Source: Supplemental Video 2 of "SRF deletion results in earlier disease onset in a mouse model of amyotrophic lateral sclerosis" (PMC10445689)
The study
The authors delete SRF, a transcription factor that responds to neuronal activity, in motoneurons of SOD1 G93A mice, and in cultured cells express SRF-VP16, a constitutively active form, to test whether SRF affects autophagy and protein aggregates.

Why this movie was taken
It is part of a live test of autophagy in HEK293 cells. Cells are transfected with a p62-GFP-mCherry reporter together with SRF-VP16; the companion control movie uses SRF-VP16ΔMADS, which cannot bind DNA. Where GFP and mCherry are both bright the overlay looks yellow; where mCherry dominates it looks red. The authors read the GFP/mCherry ratio as a measure of autophagic flux. The grey image is probably the label-free holotomography channel. Single panel, Nanolive 3D Explorer, 60× magnification, maximum-intensity projections, one frame every 2 min for about 90 min (45 frames). No clock or scale bar is visible in the frames seen.

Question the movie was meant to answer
Does the colour, amount or position of the reporter signal change over time in cells expressing SRF-VP16, and if so, how?

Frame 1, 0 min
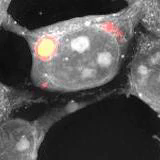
This HEK293 cell carries a reporter for selective autophagy. p62 binds ubiquitinated cargo, clusters by self-assembly, and binds LC3 on the growing autophagosome, so it is degraded along with its cargo. The tandem tag reports acidity: GFP and mCherry both fluoresce at near-neutral pH, but GFP is quenched in acidic lysosomes while mCherry persists. SRF-VP16 should drive SRF target genes constitutively, and the experiment asks whether this changes p62 delivery and turnover.

At the start, p62 is already split between two states. One large, compact body beside the nucleus, about a quarter of the nuclear width, is bright in both GFP and mCherry, so most of its p62 is probably still in a non-acidic aggregate or condensate. Its mCherry-dominant rim could be lysosomes gathered around it, or simply optical spread of a very bright signal. An mCherry-dominant cluster at the opposite end of the nucleus, and a smaller spot near the cell edge, fit p62 already in acidic compartments, which suggests autophagy was running before filming.

The cell looks healthy, with an intact nuclear outline and dense nucleoli. Its neighbours show no detectable reporter and are probably untransfected. One frame shows where p62 is, but cannot give its rate of turnover.

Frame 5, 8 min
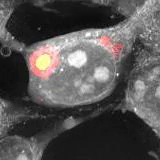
The p62 pool beside the nucleus is shifting toward the mCherry-dominant state. Over 8 minutes the core bright in both tags shrinks steadily, while the mCherry-dominant shell widens to beyond the body's original outline. Fixed optical spread, raised earlier for the rim, cannot alone explain a shell that grows as its core shrinks. If the shift reports acidity, autophagosomes are probably taking p62 from the surface of the body piece by piece and fusing with lysosomes gathered around it, which would quench GFP from the outside in. The shell is smooth, with no separate vesicles resolved, so this remains inference. GFP bleaching could also shrink the core, but would not push mCherry outward; a change in focus or display scaling might.

The small spot near the cell edge fades almost completely, through p62 degradation, bleaching or movement out of the imaged volume. The cluster across the nucleus stays mCherry-dominant but loosens into two lobes, as a group of mobile lysosomes might. The nucleus and nucleoli remain intact, so this is not a dying cell.

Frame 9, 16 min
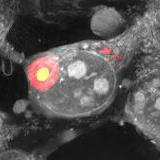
The p62 body beside the nucleus keeps converting toward the mCherry-dominant state: the core bright in both tags loses more than a third of its area, and the mCherry-dominant shell becomes about 40% thicker and denser. Most of that thickening is inward, at the core's expense, because the outer edge advances by only about a tenth. Meanwhile the mCherry-dominant cluster across the nucleus shrinks to about half, its outer lobe breaking into faint specks, mostly in the last few minutes. These opposite trends weaken the display-scaling explanation, since a global mCherry boost would brighten both. Continued acidification around the core fits, but GFP loss by bleaching would also turn the core's margin mCherry-dominant. Because mCherry resists lysosomal proteases fairly well, the cluster's lysosomes have probably dispersed or left the imaged volume rather than digested their contents within minutes.

A smooth, rounded protrusion appears against the cell's border at 10 minutes and swells within about 4 minutes, and smaller ones appear near its opposite side. They resemble membrane blebs, possibly from neighbours, and may signal local stress. The nucleus and nucleoli stay intact. The thin curved strand newly seen between nucleoli is probably a mitochondrion above or below the nucleus, superimposed by the projection.

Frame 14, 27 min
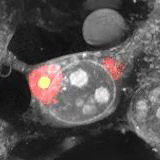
The mCherry-dominant p62 pools now spread at both ends of the nucleus, while the core bright in both tags shrinks only slightly. From about 20 minutes the shell beside the nucleus loses its round outline, fills the pocket between plasma membrane and nucleus, and sends a lobe along the nuclear edge. The opposite cluster recovers within 2 to 4 minutes, its specks merging into a granular patch that outgrows its earlier extent.

Lysosomes may be regathering there, which fits dispersal rather than digestion. But because both pools now grow together, dim cytosolic p62 in thick cytoplasm could instead be crossing the mCherry display threshold, without acidification; the opposite trends before 16 minutes do not exclude that here. The nearly stable core gives little evidence of fast clearance.

The large bleb widens steadily, by about 40% since 16 minutes, while smaller protrusions disappear. Its smooth interior suggests few organelles. The strand between nucleoli vanishes by 18 minutes, as a mobile mitochondrion might; the nucleus remains intact.

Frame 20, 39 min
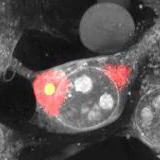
The cell's mCherry-dominant p62 signal keeps spreading at both ends of the nucleus, while the core bright in both tags shrinks only marginally. The pool around the core extends along the nuclear edge, with a fluctuating lower tip. The opposite patch turns from granular to dense and nearly continuous, mostly after 33 minutes. Both now fill the wedges between nucleus and plasma membrane, as diffuse cytosolic p62 or tightly packed lysosomes might. No separate vesicles are resolved, so rising mCherry need not mean more acidification. Differential bleaching or mCherry maturation could also shift the ratio. The persistent core shows no bulk clearance of p62.

The neighbouring bleb swells steadily, to about a quarter wider, and becomes rounder. Ordinary blebs usually retract within minutes as actin rebuilds beneath the membrane; this one does not, suggesting water influx with a weak cortex. Which cell it belongs to remains unclear. The reporter cell itself keeps its shape, nuclear envelope and nucleoli, so it shows no sign of dying.

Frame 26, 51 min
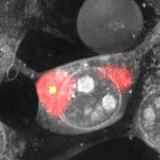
The p62 body beside the nucleus now loses its signal bright in both tags faster: the core holds nearly steady until about 47 minutes, then becomes roughly a third narrower by 51. The surrounding mCherry-dominant pool barely grows, so GFP is falling relative to mCherry without new outward spread. Continued acidification fits, but so does bleaching. Uniform GFP dimming across a bright spot would also look like a shrinking disc, collapsing fastest near the display threshold, so this need not be erosion from outside in, as I suggested at 8 minutes.

Both mCherry-dominant pools overlap the nuclear outline, and the opposite one extends further across it. Lysosomes cannot enter an intact nucleus, so this signal probably comes from cytoplasm above or below it, or from out-of-focus light.

The bleb widens by about another fifth, and small granules appear inside from 41 minutes, so it is not free of particles, as its smooth interior had suggested. The reporter cell remains intact.

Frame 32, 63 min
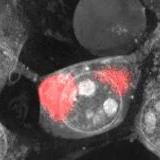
The last p62 signal bright in both tags disappears: the core breaks into scattered points by 53 minutes, leaves a trace at 55 and is gone by 57. mCherry still fills its former site, so the cell has lost detectable GFP there without clearing the tagged protein. This fits GFP quenching in lysosomes, the authors' reading of high flux. But the speckled ending is what a uniformly dimming signal would do near the display threshold, which keeps bleaching open and further weakens outside-in erosion. A faint, paler rounded area persists at the site, so the body itself may remain. The control movie, if exposed equally, is the key test.

Both mCherry-dominant areas keep expanding slowly, by about a tenth beside the nucleus and slightly more in the opposite patch, which also becomes grainier at its edge. The spreading therefore continues after the GFP is gone, so it does not depend on visible conversion of the core. The bleb widens by about a tenth and keeps its granules; the reporter cell's nuclear envelope and nucleoli remain intact.

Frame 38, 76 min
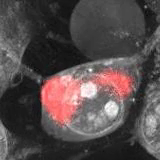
The cell keeps its p62 reporter in the mCherry-dominant state: no GFP returns at the former core, so neutral p62 is not re-accumulating there to a detectable level. mCherry also shows no loss, so lower GFP has not been followed by visible clearance of the tagged protein. With GFP below the display threshold, the overlay no longer reveals whether flux is continuing.

Both pools reach further over the nucleus through sparse, flickering fringes. The pool at the former core grows slightly, mostly before 70 minutes, and reaches the nearest nucleolus; the opposite pool grows by about a quarter, mostly after 70, and by 74 minutes their fringes meet along one side of the nucleus. The nuclear envelope still runs as a curved line through the first pool, supporting overlying cytoplasm or out-of-focus light over leakage into a ruptured nucleus. p62 can shuttle into nuclei, but a one-sided fringe gives little support for that.

The bleb has nearly stopped widening, perhaps as water influx and membrane tension approach balance, and its granules spread into a looser line. The reporter cell keeps its shape and nucleoli. The nuclear outline facing the bleb grows less distinct by 76 minutes, probably from overlying organelles or focus.

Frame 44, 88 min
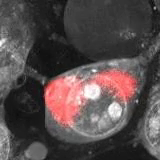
The p62 body beside the nucleus probably still holds some GFP just below the display threshold: a speck bright in both tags returns at the former core at 86 minutes and is almost gone by 88. So brief a flicker is not evidence of new neutral p62, but it means the earlier loss was not complete quenching. mCherry there stays nearly constant. The opposite pool fills in along the nuclear edge, mostly after 82 minutes, again without resolved vesicles. This cell ends with a lower GFP/mCherry ratio but no visible clearance of tagged p62. High flux fits; bleaching is not excluded.

The bleb resumes swelling, widening by nearly a fifth, so my suggestion of a balance was premature. Its interior dims as it expands, which fits dilution by water if contrast reports refractive index. A smaller, denser rounded body appears below the cell from about 80 minutes. The upper nuclear envelope is clear again, so its earlier fading was not rupture.

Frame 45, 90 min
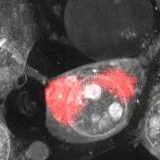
The p62 body beside the nucleus still holds some detectable GFP: a small speck bright in both tags is back at the former core, after almost vanishing at 88 minutes. A second return to the same site strengthens the idea of a residual p62 body, with GFP hovering near the display threshold. Some of its p62 is therefore probably outside strongly acidic lysosomes, though not necessarily at neutral pH: in other work EGFP still glowed at pH 6.0 to 6.5 (PMC4207750). A 2-minute flicker is too brief and small to show new aggregation, and a slight focus change could cause it.

Both mCherry-dominant pools keep their extent apart from fluctuating fringes, and the bleb, nuclear envelope and nucleoli do not visibly change. Over the movie, then, this cell moved from a large core bright in both tags to widespread mCherry-dominant signal, without visible clearance of tagged p62. That fits autophagic delivery to lysosomes, but bleaching and display thresholds remain alternatives, and one cell without its control cannot show that SRF-VP16 caused the shift.

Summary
P62 clusters with ubiquitinated cargo, binds LC3 and enters autophagosomes, which fuse with lysosomes. Acid there quenches GFP while mCherry persists, so a falling GFP/mCherry ratio can report delivery. At 0 min this cell held one large p62 body beside the nucleus, bright in both tags, and smaller mCherry-dominant pools. The core bright in both tags lost about half its area over 16 min as an mCherry-dominant shell widened around it. From about 20 to 47 min it shrank slowly, by about another quarter, while mCherry spread into the cytoplasm at both ends of the nucleus. It then shrank quickly, was gone by 57 min, and returned as tiny specks at 86 and 90 min. The tagged protein was not visibly cleared: mCherry ended more widespread than it began, and kept spreading after the core had gone. The cell kept its shape and nuclear envelope. A bleb beside it, of uncertain ownership, swelled from 10 min to the end.

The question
Yes, the reporter changes. Its signal goes from a large spot bright in both tags (0 min) to a small core inside an mCherry-dominant shell (16 min), a still smaller core (51 min), none (76 min) and a speck (90 min). The mCherry area grows at both ends of the nucleus, about two-thirds of the gain coming before 51 min. The movie answers the descriptive question clearly for one cell, but the mechanism only partly. High autophagic flux fits; GFP bleaching, mCherry maturation and display thresholds could contribute, and no separate lysosomes are resolved. In Supplemental Video 1, possibly the ΔMADS control, bodies bright in both tags persist and GFP rises relative to mCherry. That contrast agrees with the authors' reading, but the movie's identity is not confirmed and its display differs, so it cannot attribute this cell's change to SRF-VP16.

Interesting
First, GFP loss is uneven: fast, slow, then fast again. This could mean episodic delivery of p62, or a bright spot dimming through a display threshold. I have low confidence in the first. Raw intensities, with bafilomycin A1 and a bleaching control, would separate them.

Second, the bleb swells for over an hour without retracting, nearly tripling in width after 16 min, and its interior dims steadily from about 20 min. Ordinary blebs expand for 10 to 30 seconds and retract over 1 to 2 minutes (PMC4632591). Its contrast falls to about a third while its volume, if spherical, grows more than 20-fold, so cytosol has probably entered along with water, beneath a weak cortex, perhaps after light or transfection stress. I am confident of the swelling, not its cause or owner. Membrane and actin markers, osmotic changes and unilluminated fields would test this.

Third, the largest nucleolus looks angular at 0 and 16 min but gradually becomes slightly rounder and more compact by about 43 to 51 min. Reduced RNA polymerase I activity can round nucleoli, so this might be mild stress; focus or cell rotation could also explain it. Confidence is low. 5-ethynyluridine labelling of nascent RNA and a fibrillarin marker, in illuminated and dark cells, would test it.

